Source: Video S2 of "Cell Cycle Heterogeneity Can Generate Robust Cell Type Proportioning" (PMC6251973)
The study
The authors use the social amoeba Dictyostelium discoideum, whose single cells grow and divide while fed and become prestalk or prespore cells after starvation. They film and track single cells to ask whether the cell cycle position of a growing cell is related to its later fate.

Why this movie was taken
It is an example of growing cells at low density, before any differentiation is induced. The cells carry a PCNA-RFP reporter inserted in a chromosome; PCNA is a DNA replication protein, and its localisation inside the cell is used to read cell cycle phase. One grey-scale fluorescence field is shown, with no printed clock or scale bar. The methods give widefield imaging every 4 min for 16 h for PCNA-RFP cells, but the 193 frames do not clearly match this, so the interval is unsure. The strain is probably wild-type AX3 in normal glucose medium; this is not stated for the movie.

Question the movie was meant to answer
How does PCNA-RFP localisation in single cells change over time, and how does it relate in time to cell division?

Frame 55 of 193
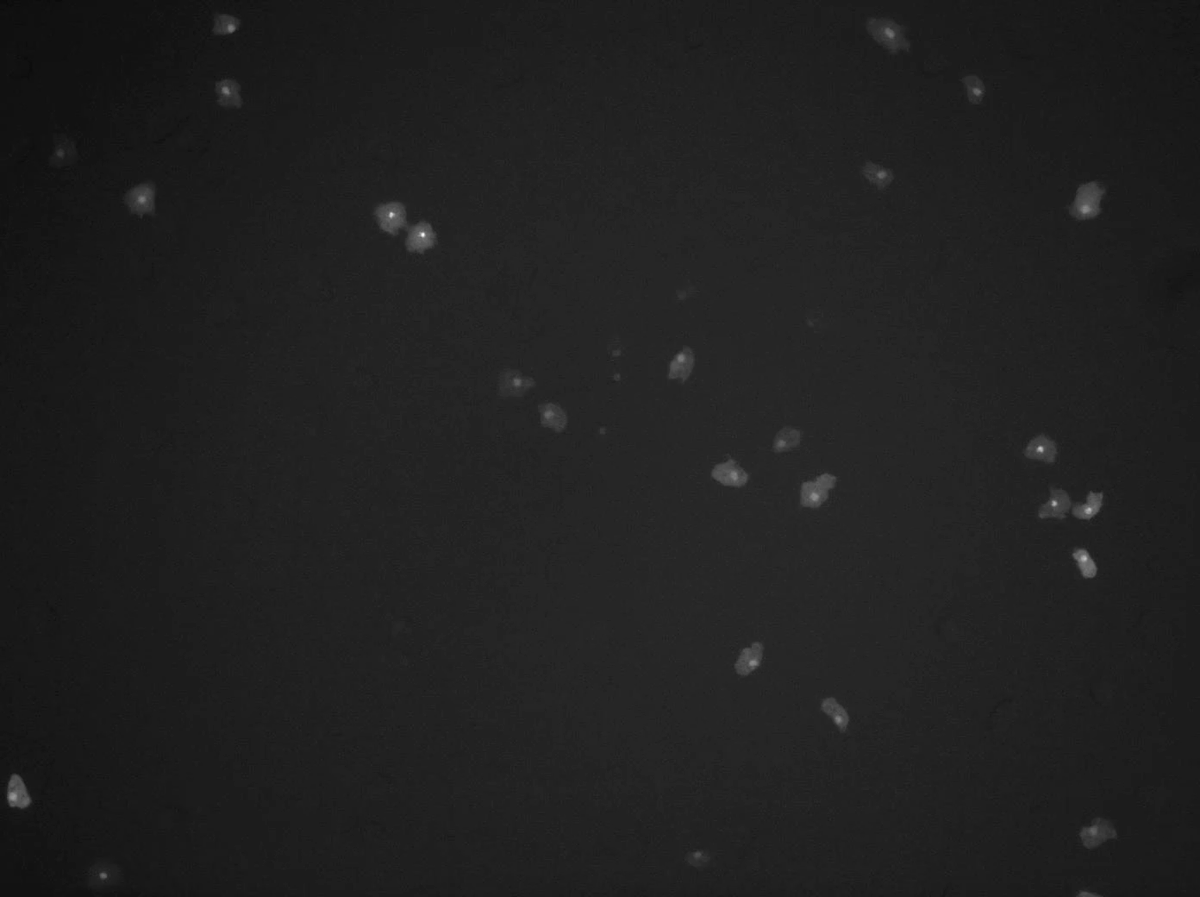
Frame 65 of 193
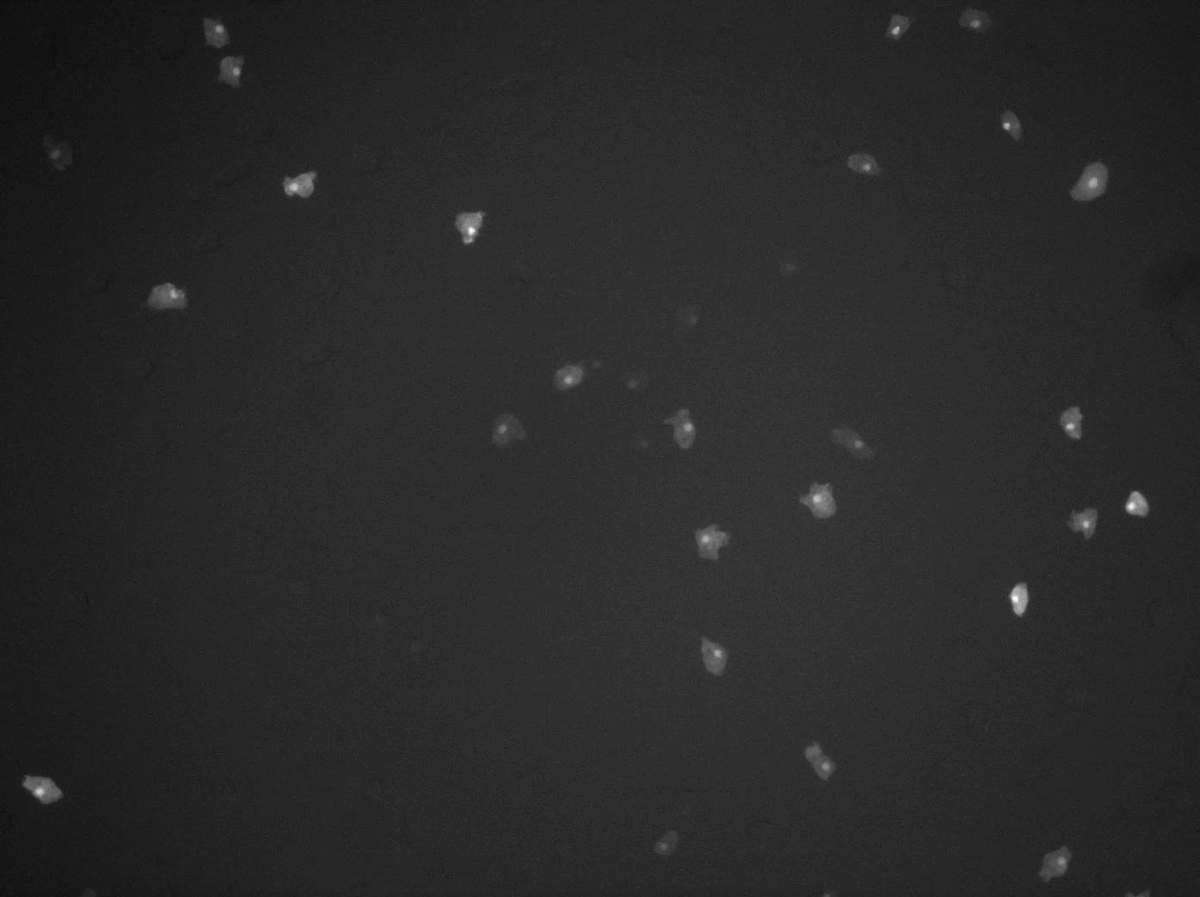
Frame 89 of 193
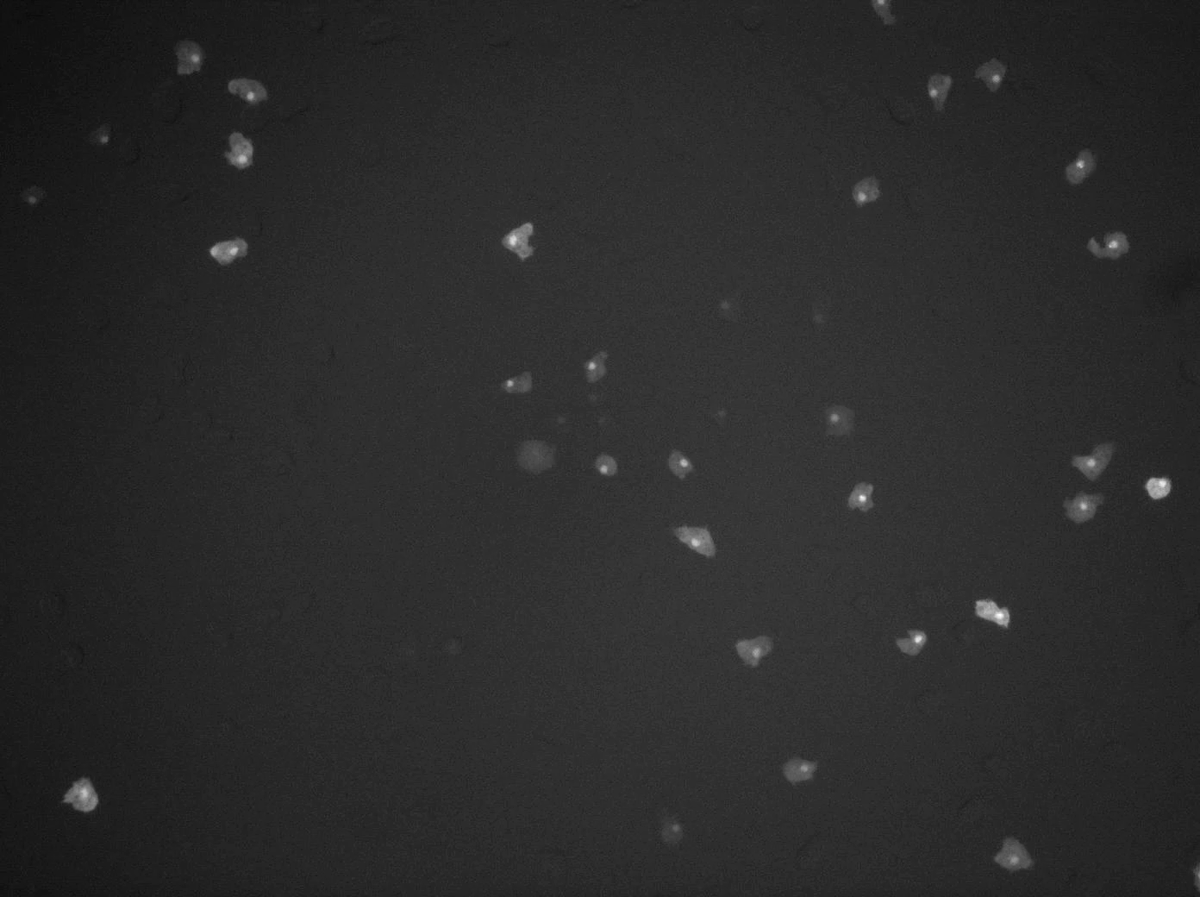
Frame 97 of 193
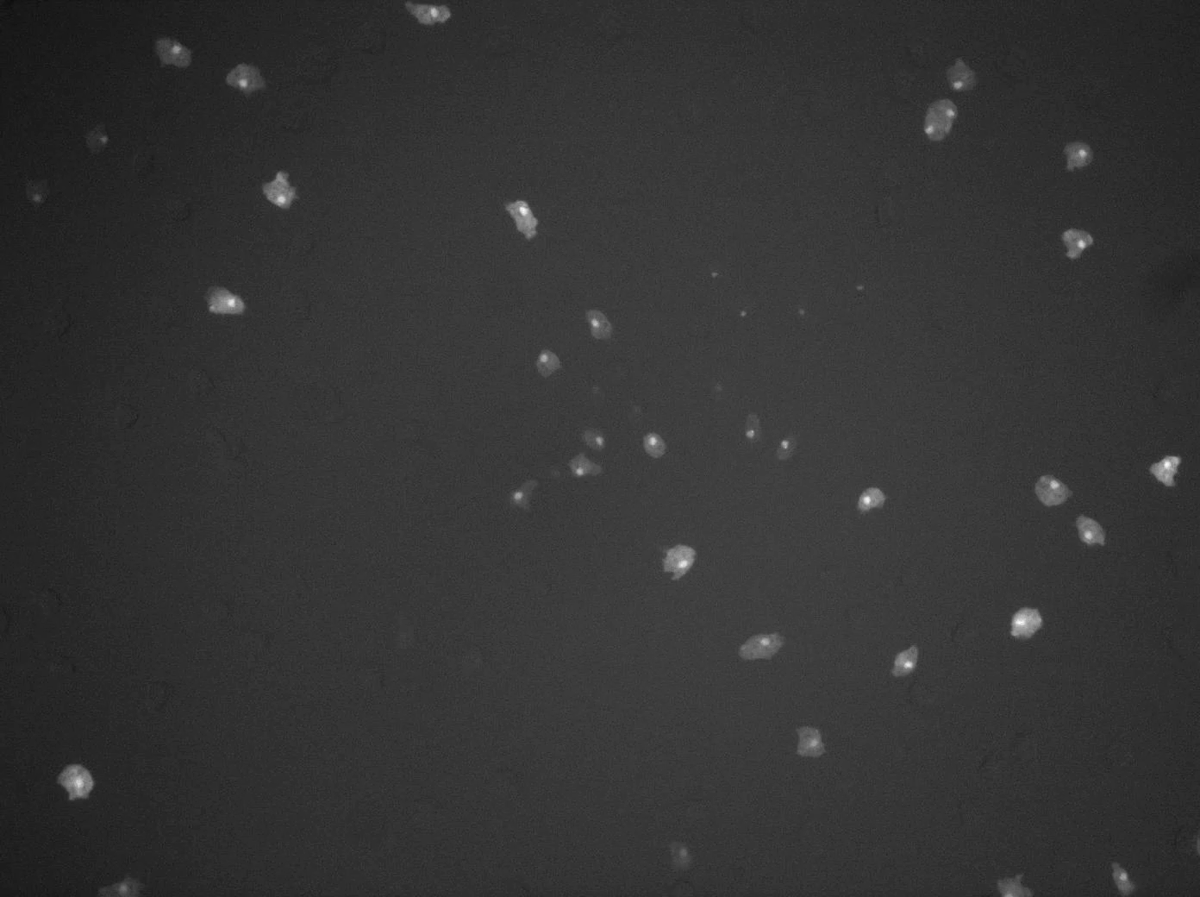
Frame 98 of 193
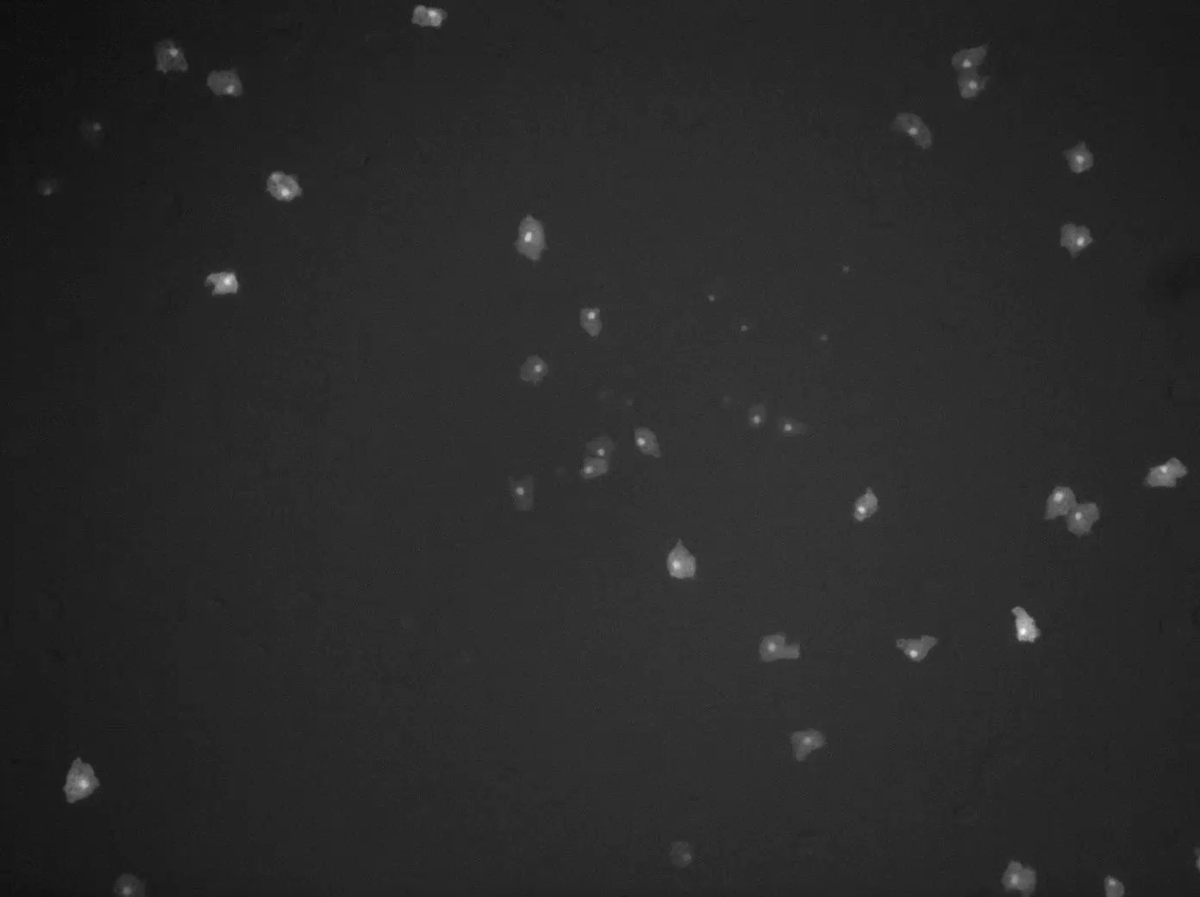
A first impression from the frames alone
A bright lower-right cell appears to take about 142 frames from birth to division, longer than the sister pairs timed so far. Frames: a daughter from the division at 49-50 can be followed as a bright, mostly isolated cell through the close-ups to the split seen by 193, with nuclear PCNA kept until 190. Knowledge: G2 is variable in this organism. Inference: this would be a complete cycle of about 9.5 h if frames are 4 min apart. It suggests that the undivided bright upper-left cells may lie in a slow tail rather than being permanently arrested, and that high PCNA-RFP may go with slow cycling.

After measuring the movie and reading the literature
A bright amoeba takes unusually long to divide
One brightly labelled amoeba, the slowest of the 11 clear birth-to-division cycles I could follow in this movie, takes 143 frames (probably about 12 hours), which is slow but inside the range the paper already plots; whether brighter cells are generally slower cannot be settled here.

What cannot be tested comes first: the movie has no clock and no unlabelled cells, and the only other movie is bright field without PCNA signal. So the cause of slow cycling, and any effect of the reporter, are untested.

Growing Dictyostelium cells spend most of their cycle in G2, whose length varies. The first reader noticed one bright cell taking about 142 frames from birth to division and suggested that bright cells may be slow and not arrested.

The observation holds. The mother has lost its nuclear dot at frame 49 and two dotted daughters are present at 50. The lower daughter can be followed in every frame; the few close detections are a distinguishable dimmer neighbour at 57 and lobes of the cell itself at 86 and 176. Its dot is gone at 192, and two daughters with about half its signal each appear at 193. That is 143 frames, the longest of 11 clear complete cycles; the other 10 run from 86 to 128, and a doubtful twelfth is 61. Its sister is undivided at 193.

The time is probably longer than the reader assumed. 193 frames fit the stated 16 h only at 5 min, and S-phase values in Figure 3A lie on a 5-min grid. This is inference; it gives about 11.9 h instead of 9.5 h. The paper reports a mean of 8.3 h and plots cells up to 12 h or more, with correlated sisters. The cell is therefore in a tail already published.

On arrest, 1 of the 2 bright upper-left sisters divides at 175, after 120 frames; the other is undivided after 138. Arrest is ruled out for the two bright cells seen dividing, and stays open for the two still undivided.

On brightness, brighter families rank slower among 17 cells in 9 families (concordance 0.80, family-level p = 0.012). Several measurements go against reading this as a reporter effect. Brightness follows segmented area almost exactly (Spearman 0.91). Area alone gives 0.77 and early birth alone 0.77. Adding the family with the ambiguous 61-frame cell gives 0.71, and removing the two dimmest families as well gives 0.57 (family-level p = 0.17). Cells lost in the crowded centre were excluded, which may bias the sample. Early births alone still give 0.79, but from only 10 cells.

What remains is one well-tracked slow cell that fits the source paper's own distribution. A link between reporter level and cycle time would need many more lineages and unlabelled cells filmed alongside.

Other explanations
1. Track swap. Against: every frame viewed, no unexplained close approach, smooth signal and halving at division. Under 3%.
2. High PCNA-RFP slows the cycle, or marks slow cells. The causal test (unlabelled or low-expressing control) cannot be run. For: 17 cells, 9 sister families, 11 divisions, undivided cells censored: concordance 0.80, family-level permutation p = 0.012; restricted to births by frame 76, 0.79 (10 cells), and 0.79 without the target's family (8 cells). Against: adding the family with the ambiguous 61-frame cell gives 0.71 (family 0.75, p = 0.015), and also dropping the two dimmest families gives 0.57 (family 0.64, p = 0.17). Brightness and segmented area at birth are almost the same variable (Spearman 0.91), and area alone gives 0.77. Early birth alone also gives 0.77, and slow movement 0.72, so the order of birth and other traits explain the ranking about as well. About 15% that a real association with reporter level exists; lower that it is causal.
3. Light damage in cells with more fluorophore. No dose variation or control; untested. About 10%.
4. Permanent arrest of bright cells. Rejected for two cells, the target and one upper-left cell. Not excluded for the other upper-left cell (at least 138) or the target's sister (at least 143), which are censored.

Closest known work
PMC6251973 (source, opened; nearest): the same wide distribution, slow tail and sister correlation, which covers the main finding. Differs in not plotting PCNA-RFP level against cycle length; its Fig 6F-G links a different reporter (rrgA) to long cycles.
What would be left as new is only a reporter-brightness relation, which this movie does not establish.
PMC13186565 (passages opened): same system, cycle-length variation and priming; no PCNA passage returned.
PMC3838634 (passages opened): heterogeneous RasD expression in growing cells; no such timing seen.
PMC5464964 (passages opened): endogenously tagged PCNA in mammalian cells rises about two-fold through the cycle, as here; no brightness versus cycle-time relation in the passages read.
PMC3386910 (passages opened): RblA represses S-phase and mitotic genes including pcna; no single-cell timing seen.
Muramoto and Chubb 2008, the PCNA imaging reference, was not found in the search and was not read.

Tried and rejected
Track swap, including 154-176: rejected by viewing every frame and by neighbour distance; the one close detection there, at 176, is a lobe of the cell itself. Saturation: under 1% of the cell's pixels. Permanent arrest of the bright upper-left pair: 1 of 2 divides. Brightness as the explanation: suggestive, but confounded with area and birth order and not robust to the ambiguous family. Another bright family, born at 124, is undivided after 69 frames and uninformative. Families or daughters whose identity was lost in the crowded centre (born 72, one born 105) or at the top edge (born 60) were left out, a selection that could bias the comparison. mmc5 could not serve as a control.

